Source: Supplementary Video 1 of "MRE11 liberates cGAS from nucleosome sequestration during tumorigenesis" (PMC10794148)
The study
The authors ask how the DNA sensor cGAS, which binds nucleosomes in the nucleus, responds to DNA damage and to DNA in the cytoplasm, and test whether MRE11, a DNA double-strand break sensor, plays any part.

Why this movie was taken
To follow cGAS over time in living human MDA-MB-231 breast cancer cells after transfection with nucleosome core particles. Wild-type (WT) cells are shown in the first frame and sgMre11 cells (CRISPR-targeted MRE11 mutant) in the last, so the two appear to be shown one after the other. Left panel: OG-NCP, Oregon Green-labelled nucleosome core particles (green). Middle: RFP-cGAS (orange). Right: merge. Widefield, 20x objective, 37 °C; methods give one image every 14.5 s. The printed clock is in seconds, 0.00 in the first frame and 3458.33 in the last; it probably restarts for the second cell line. Scale bar 10 µm.

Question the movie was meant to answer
Where are RFP-cGAS and the labelled nucleosome particles over time after transfection, and do WT and sgMre11 cells differ?

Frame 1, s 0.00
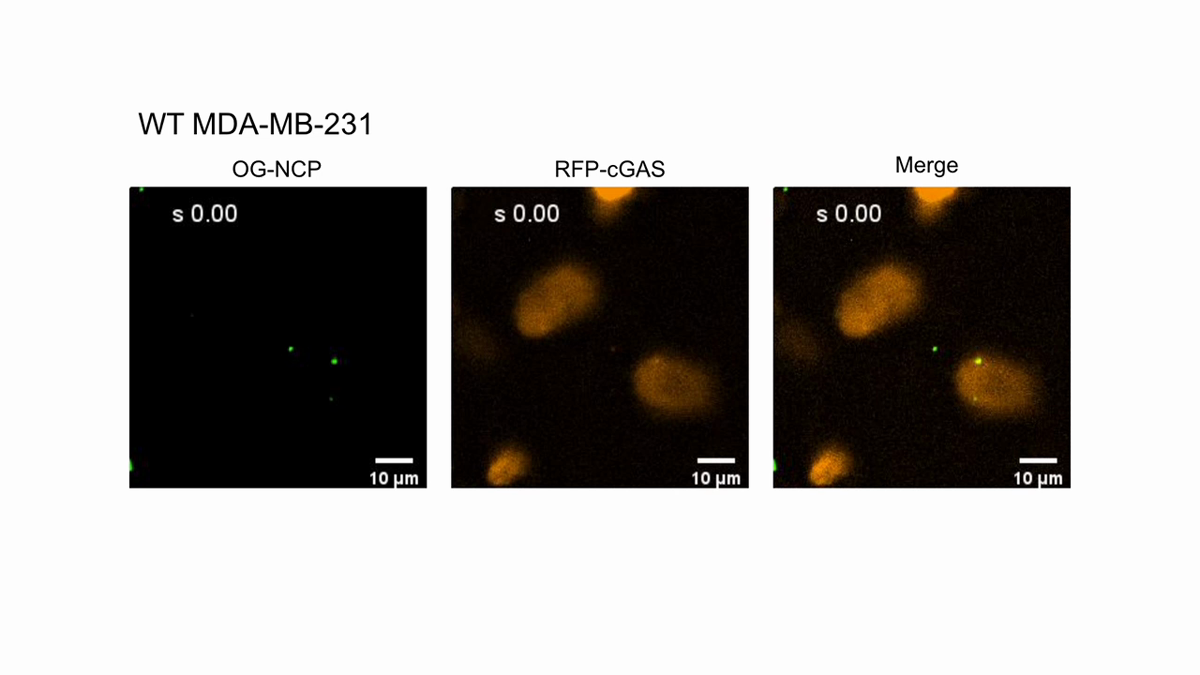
In these breast cancer cells, cGAS is stored mainly in the nucleus at the start. RFP-cGAS fills smooth, oval, nucleus-sized bodies about 20 µm long, with little detectable signal in the surrounding cytoplasm. From other work, cGAS docks on the acidic patch of histones H2A–H2B, which blocks its DNA-binding sites and keeps it from responding to the cell's own chromatin. When free cGAS binds double-stranded DNA, it makes cGAMP, which activates STING and innate immune signalling. MRE11, with RAD50 and NBN, recognises broken DNA ends. The experiment asks whether cGAS redistributes when nucleosome particles arrive from outside, and whether that depends on MRE11.

Few particles have reached these WT cells. One OG-NCP spot lies between nuclei, one sits at the edge of a nucleus and a fainter one overlies that nucleus. A single nucleosome is about 11 nm across, so each spot is probably a cluster or transfection complex, perhaps still inside an endosome. Widefield overlap cannot show that a particle is inside the nucleus. Very faint RFP points at the two brighter particles could be a little bound cGAS or bleed-through. The cells differ in RFP-cGAS level, probably through uneven expression, but none shows strong cGAS foci: most of the sensor remains spread through the nucleus.

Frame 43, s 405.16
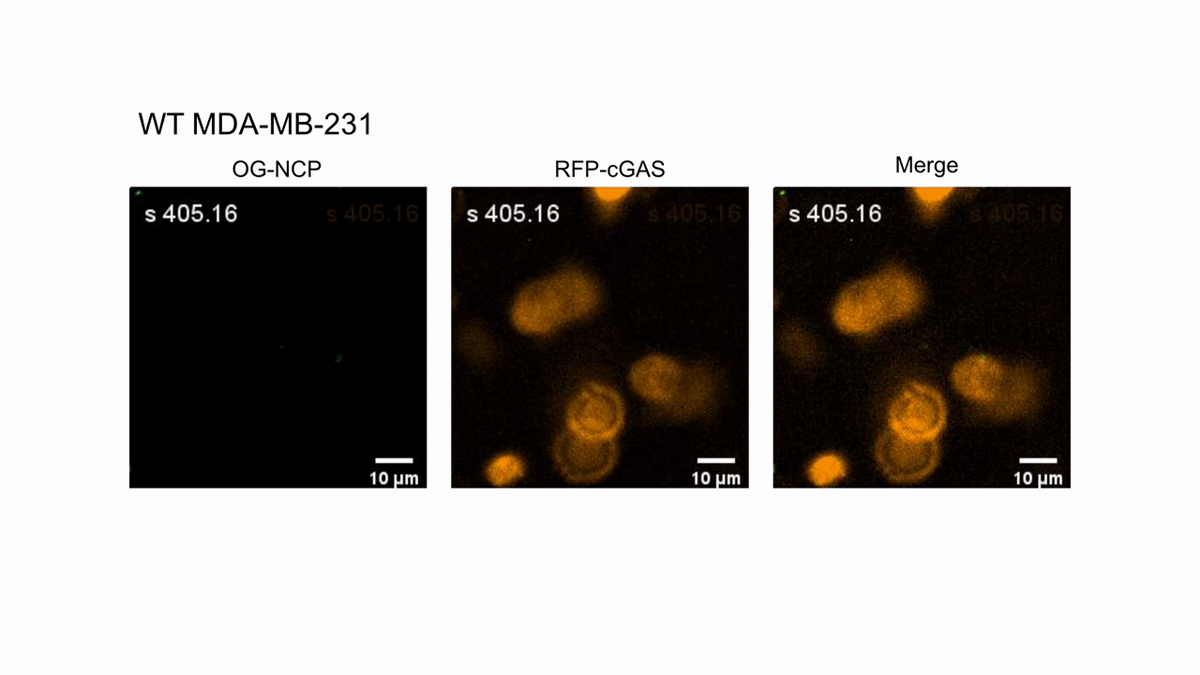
WT cells still hold most of their cGAS in or over the nucleus, but its distribution has become less even. In the cell next to the particles, RFP-cGAS loses its smooth oval outline by about 130 s. By 405 s it forms a compact, brighter body with a dim, blurred lobe beside it. The larger neighbouring nucleus gains a milder waist. The dim lobe could be cGAS leaking into the cytoplasm as the nucleus deforms, but tilting or focal drift would look similar.

The nucleosome particles come and go rather than accumulate. The one between cells stays bright to about 270 s, nearly vanishes by 347 s, is bright again at 376 s and dim once more at 405 s. The one at the nuclear edge falls to about a tenth of its starting signal by 270 s, then partly recovers by 347 s. Signal that returns has not been lost to bleaching or dispersal, so both particles are probably moving through the focal plane, as loosely held or floating complexes would. Neither shows nuclear entry, and no lasting cGAS focus forms where they were.

The two ringed RFP bodies, which appear between 376 and 405 s, are probably detached cells or debris drifting in above focus, not a cGAS response.

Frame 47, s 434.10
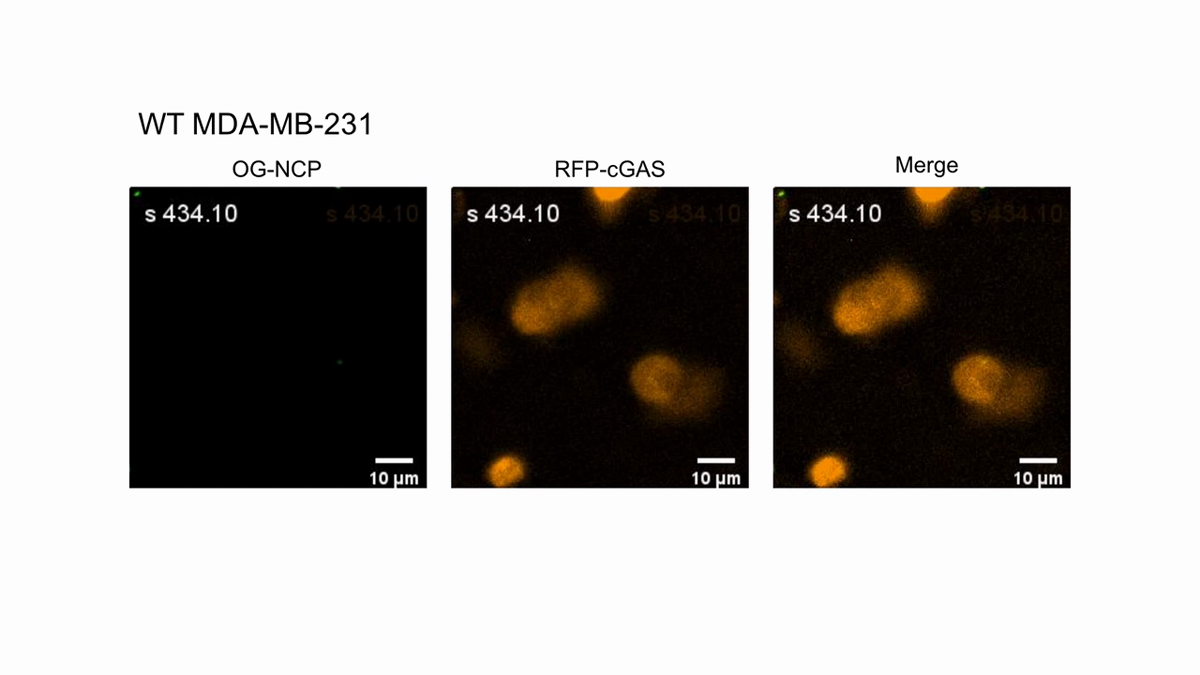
The two ringed bodies were floating, not a cGAS response. They travel roughly 40 µm in one 14.5 s interval, passing beside the larger nucleus, and are gone by 434 s. That is about 3 µm/s, far faster than a breast cancer cell crawls, so they are probably detached cells or debris carried by the medium. The attached cells keep their places and RFP-cGAS levels as the bodies pass.

In the cell with the compact body, cGAS keeps its two-part distribution: a bright, rounded part with a slightly clearer edge, and the dim lobe beside it. The lobe neither spreads nor drains, which argues against rapid ongoing leakage but not against an earlier one, or a tilted or overlapping nucleus. A very faint OG-NCP spot remains over the compact body's margin, so not all particle signal there is lost. No RFP-cGAS focus forms on it, giving no visible sign of cGAS recruitment.

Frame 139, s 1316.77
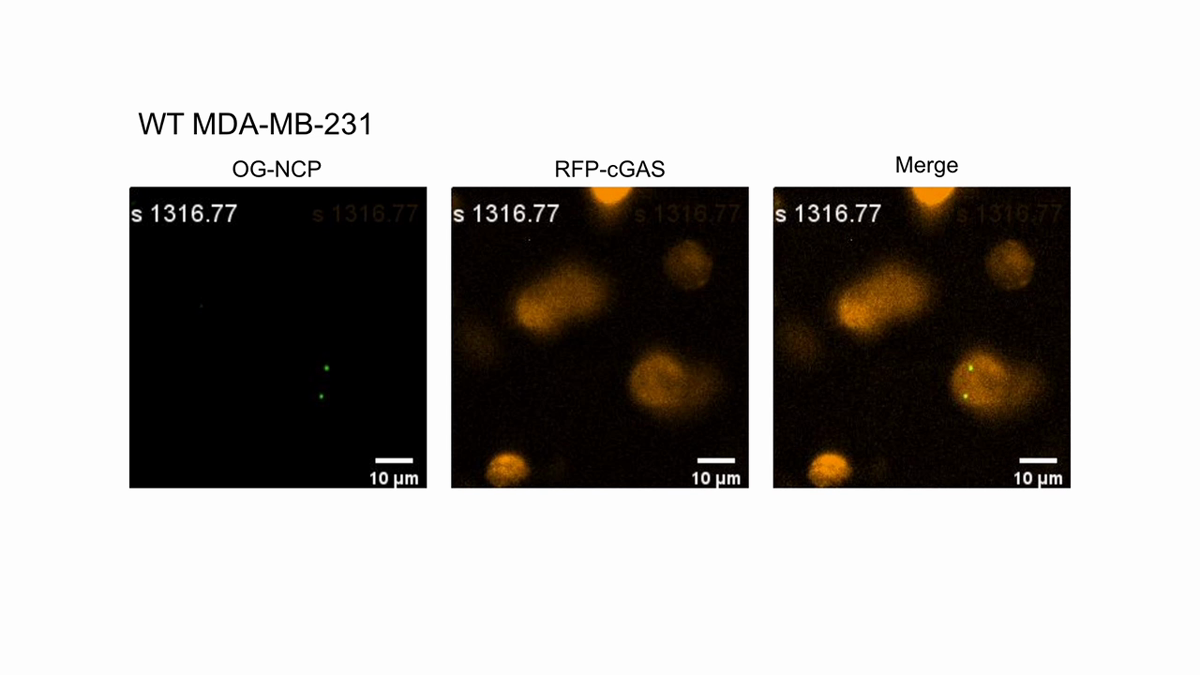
Labelled nucleosome particles are now being retained on or in one WT cell, but its cGAS does not gather around them. The faint OG-NCP spot over the compact RFP-cGAS body brightens by about 720 s and stays near its margin. A second emerges faintly by about 765 s, near where a faint spot overlay this nucleus at 0 s, and strengthens, so two persist roughly 7.5 µm apart. Such confinement suggests surface attachment, an endosome or a tethered aggregate rather than free diffusion; overlap with the nucleus does not show entry.

The spot between cells returns by about 515 s, stays bright to about 745 s, and is gone by 765 s. So abrupt a loss fits a loose particle leaving the focal plane or being carried off better than gradual bleaching or breakdown. It disappears about 17 µm from the place where the second spot emerges, so there is no reason to treat them as one particle.

RFP-cGAS stays diffuse, with the dim lobe still present and no clear focus at either particle. The round, weakly RFP-positive body beside these cells, visible from about 1027 s, is probably a settling detached cell.

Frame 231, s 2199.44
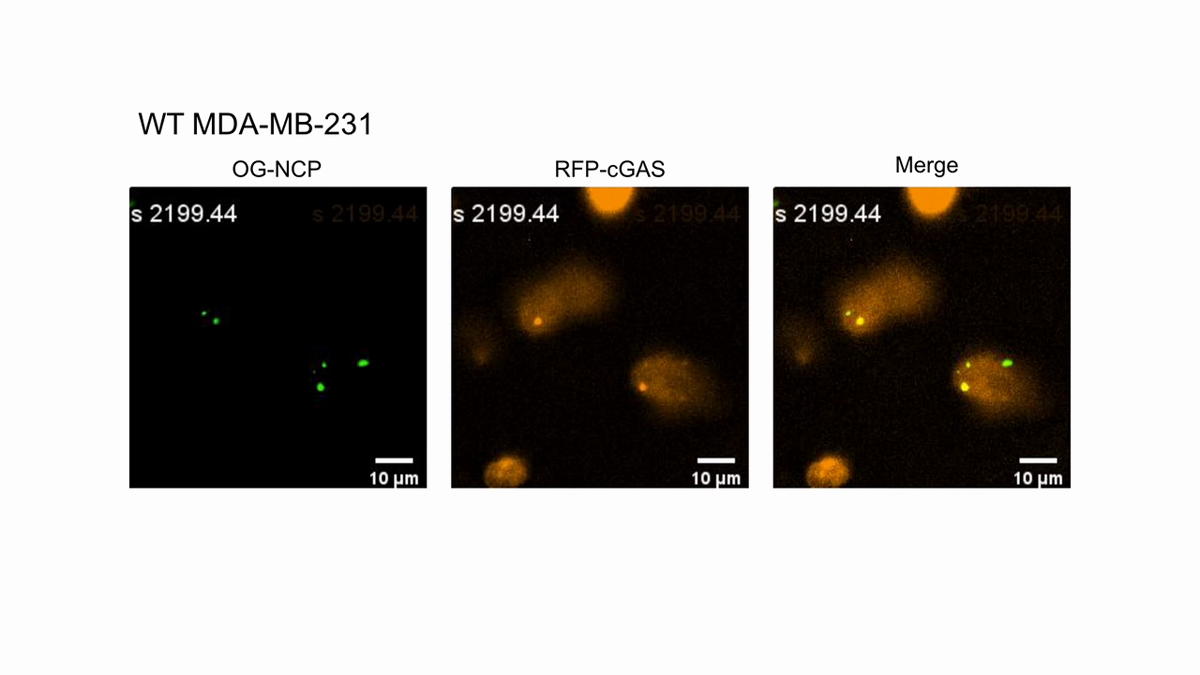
WT cGAS now gathers on some of the nucleosome particles, the first clear recruitment in this movie. In the cell with the compact body, the second OG-NCP spot strengthens from about 1606 s and is fully bright by 1750 s while RFP-cGAS there stays diffuse. cGAS then builds on it from about 1830 s and nears its plateau by 1970 s, with the label steady, so this is recruitment over two to three minutes and not a particle coming into focus. In the larger neighbour, two particles are visible by 1606 s. The inner one brightens sharply and gains a cGAS focus almost together, between about 2010 and 2055 s; a clump opening up could do this, but so could focal movement.

A third, dimmer WT cell beside that neighbour gains a broad RFP-cGAS patch by 1867 s, as OG-NCP specks appear there. The specks fade by about 2100 s but the patch remains. It is either recruitment or RFP-bearing debris that landed with label.

Recruitment is selective: the bright, elongated particle that reaches the compact cell by about 1980 s has at most a faint RFP point at 2199 s. That, with the delay, argues against simple bleed-through. Probably a particle becomes accessible only after escaping an endosome, although widefield overlap cannot tell nucleus from cytoplasm.

Most cGAS remains diffuse. Nucleosome binding can hold cGAS inactive (PMC8783940), so recruitment does not show cGAMP production.

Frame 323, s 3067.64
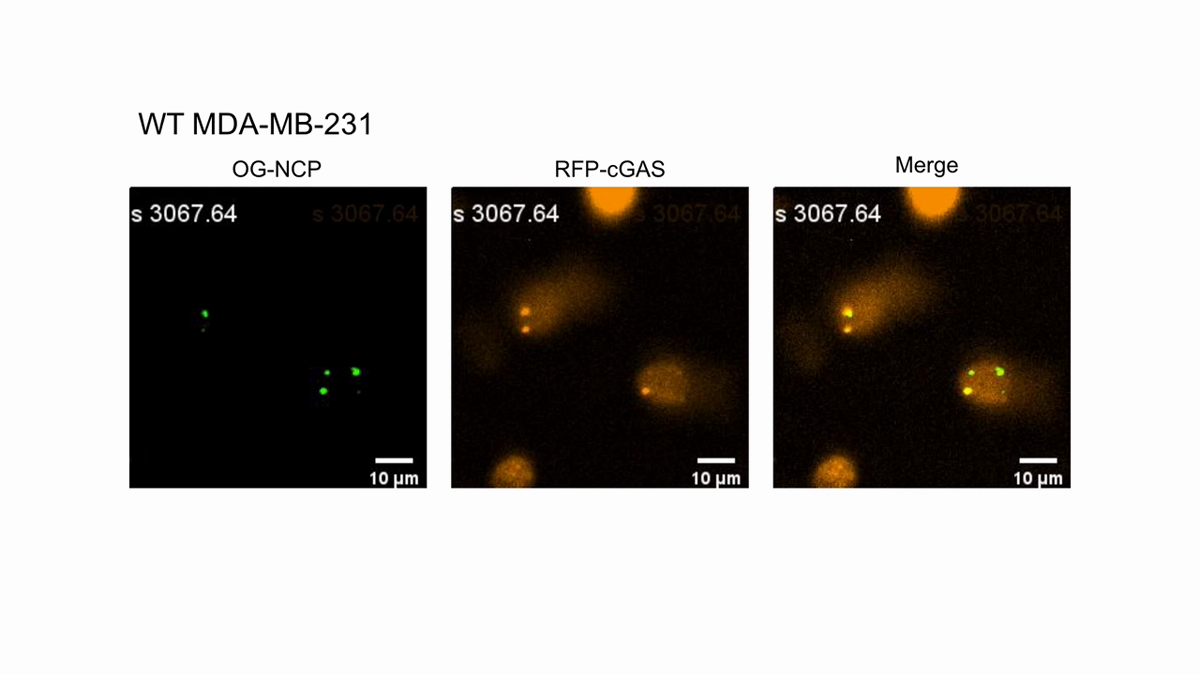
WT cells recruit cGAS to a second nucleosome particle in the larger neighbour, and recruitment again lags arrival. The outer OG-NCP spot grows because another particle appears beside it by 2373 s and merges with it by about 2470 s; the joint body keeps brightening to about 2770 s with no clear RFP-cGAS focus. A focus then appears by 2822 s and is strong by 2865 s, while the particle signal drops by over a third. cGAS gain with label loss fits a sudden change in the clump, probably endosome rupture or DNA coming free, though neither is visible.

The inner particle loses its OG-NCP signal between about 2600 and 2940 s, yet its cGAS focus persists, which argues strongly against bleed-through. Particles in the compact cell do not fade over this time, so general bleaching is unlikely; label was probably lost or moved away while cGAS stayed on remaining DNA or on itself. Both foci persist at 3068 s, about 4.5 µm apart near the margin of the cGAS-filled body.

The compact cell keeps one strong focus. Its elongated particle carries a weaker but steady RFP point, so particles remain unequal targets. The patch in the third, dim cell fades and is hard to see by about 2800 s.

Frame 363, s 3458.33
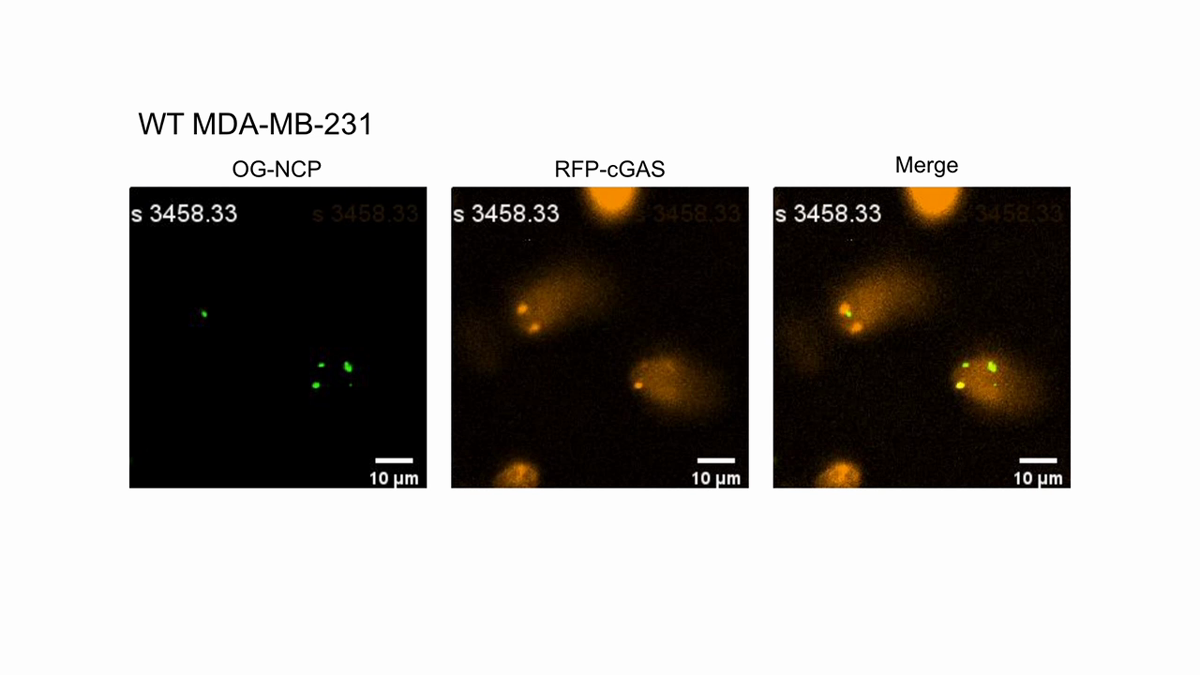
WT cGAS foci in the larger neighbour hold their size but come apart from their labelled particles. Both stay about 2–2.4 µm across from 3068 to 3458 s. The outer focus sits on its particle until about 3040 s, then its centre moves about 1.5–2 µm away by 3210 s and stays offset, so the label ends at its edge. The inner focus, which has no detectable OG-NCP, shifts about 3 µm relative to the outer one and briefly dims and blurs near 3210 s before sharpening again. The compact cell's focus stays centred on its particle throughout, so the offset is not a mismatch between channels. cGAS is therefore probably holding on to unlabelled DNA, or has joined a cGAS–DNA condensate like the mobile, fusing droplets known from other work (PMC9417938). cGAMP production remains untested.

The compact cell keeps its single strong cGAS focus, about the same size, on the particle that recruited first; the others carry only faint RFP points. Its particles keep a similar spacing as they shift together, so they move with the cell. Its dim lobe nearly vanishes around 3270 s and returns by 3400 s, which favours tilt, overlap or focal drift over the cGAS leakage suggested earlier.

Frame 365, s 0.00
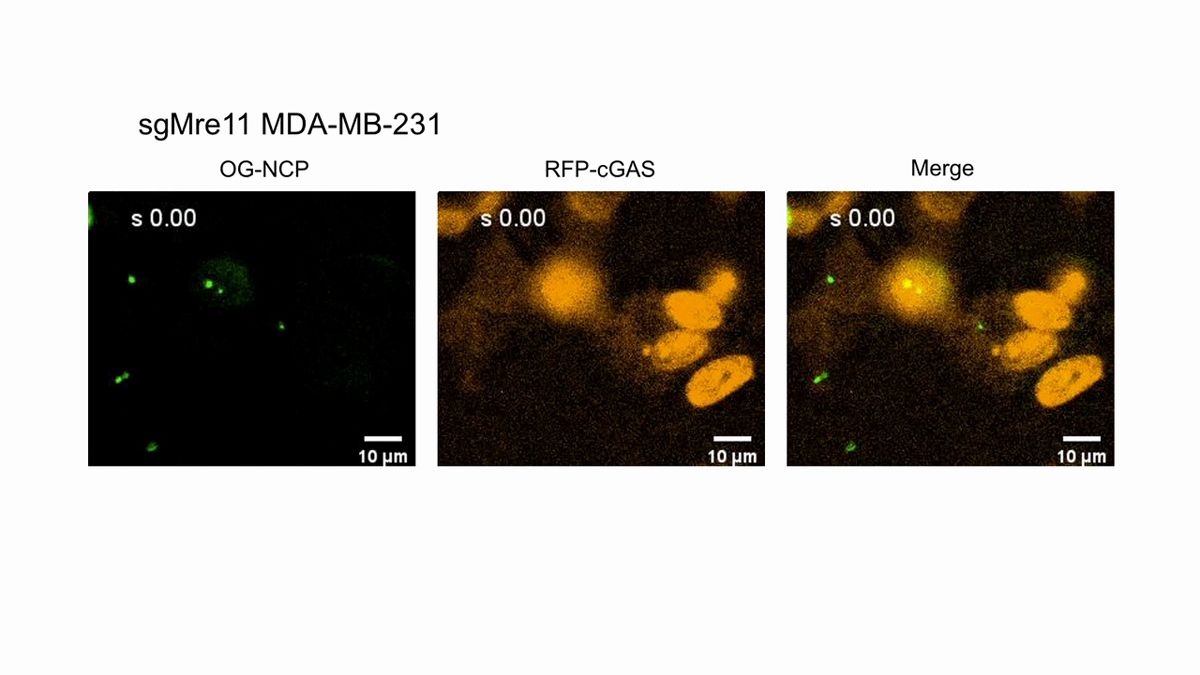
The clock restarts with sgMre11 cells, and their cGAS, like that of WT cells at the start, is stored mainly in the nucleus. RFP-cGAS fills several sharp ovals about 15–20 µm long; the dark gap inside one is probably a nucleolus, where cGAS is sparse. Faint RFP also lies around some nuclei, but the grainier background is about twice as bright as in WT, so the display is stretched and this cannot be read as more cytoplasmic cGAS.

A small RFP-cGAS body, about 2 µm across, sits beside one nucleus without an OG-NCP spot. It could be a micronucleus, a known cGAS target in other work (PMC8783940), and so should not be counted as recruitment to transfected particles.

More particles are present than at WT time zero, and most lie away from bright nuclei without clear RFP foci. Two overlie a blurred, round cell with diffuse OG-NCP-channel signal. Its RFP-cGAS shows no matching foci, but it is already close to the top of the display range, where a modest focus would not show; WT nuclei were only about half as bright on screen. That OG-NCP haze could be dispersed label, autofluorescence or bleed-through. Any MRE11 effect must be judged from later recruitment, and best on particles lying off the brightest nuclei.

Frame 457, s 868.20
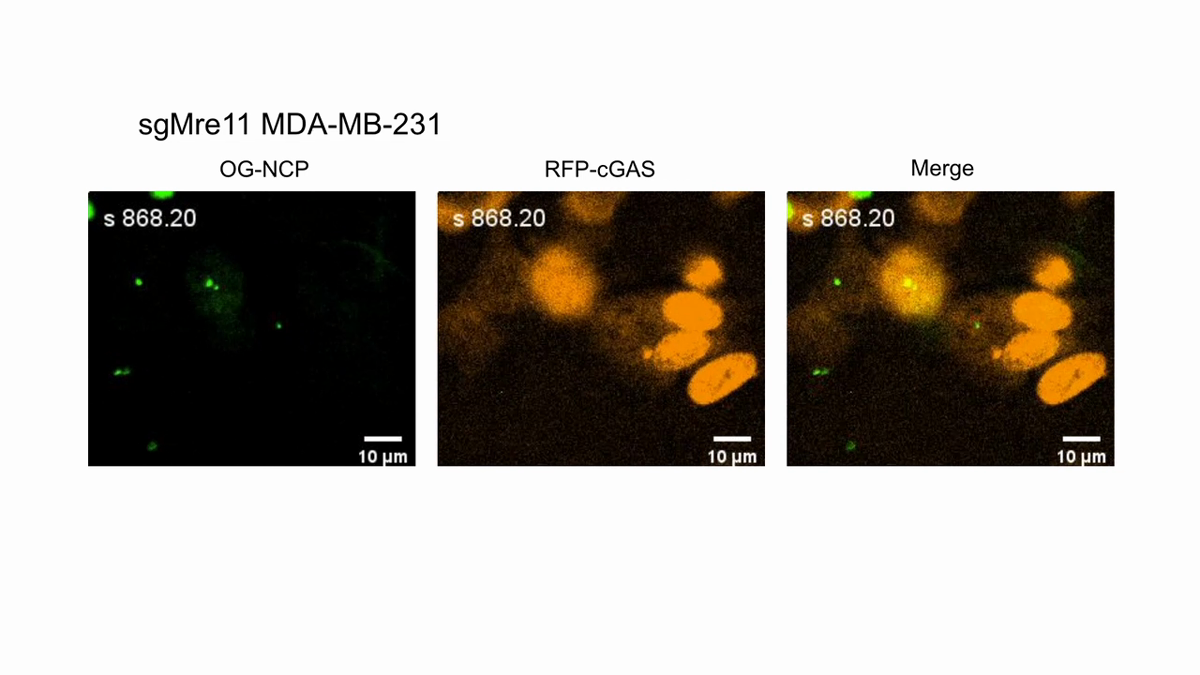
The sgMre11 cells keep cGAS mainly in their nuclei through 868 s, and none gathers it visibly on a labelled particle. Two OG-NCP spots persist over the blurred, round cell without an RFP-cGAS focus, though its nuclear signal is still too near the display ceiling to reveal a modest one. The particle in the faint RFP haze beside the clustered nuclei is a better test: it dims by about 290 s, is clearer again by 709 s, probably through focal movement, and lacks an obvious cGAS focus. This does not yet show an MRE11 effect: the WT cells had no clear foci at this clock time either, and first recruited cGAS from about 1830–1870 s.

The small RFP-cGAS body stays beside the same nucleus without OG-NCP. That stability fits a micronucleus or nuclear bleb better than passing debris, though a DNA stain would be needed to tell. Nuclear RFP looks brighter from about 145 s, but such a broad change could reflect focus or display scaling rather than new cGAS. The blurred nucleus above the cluster becomes rounder and separates from its neighbour, perhaps as that cell shifts or loosens.

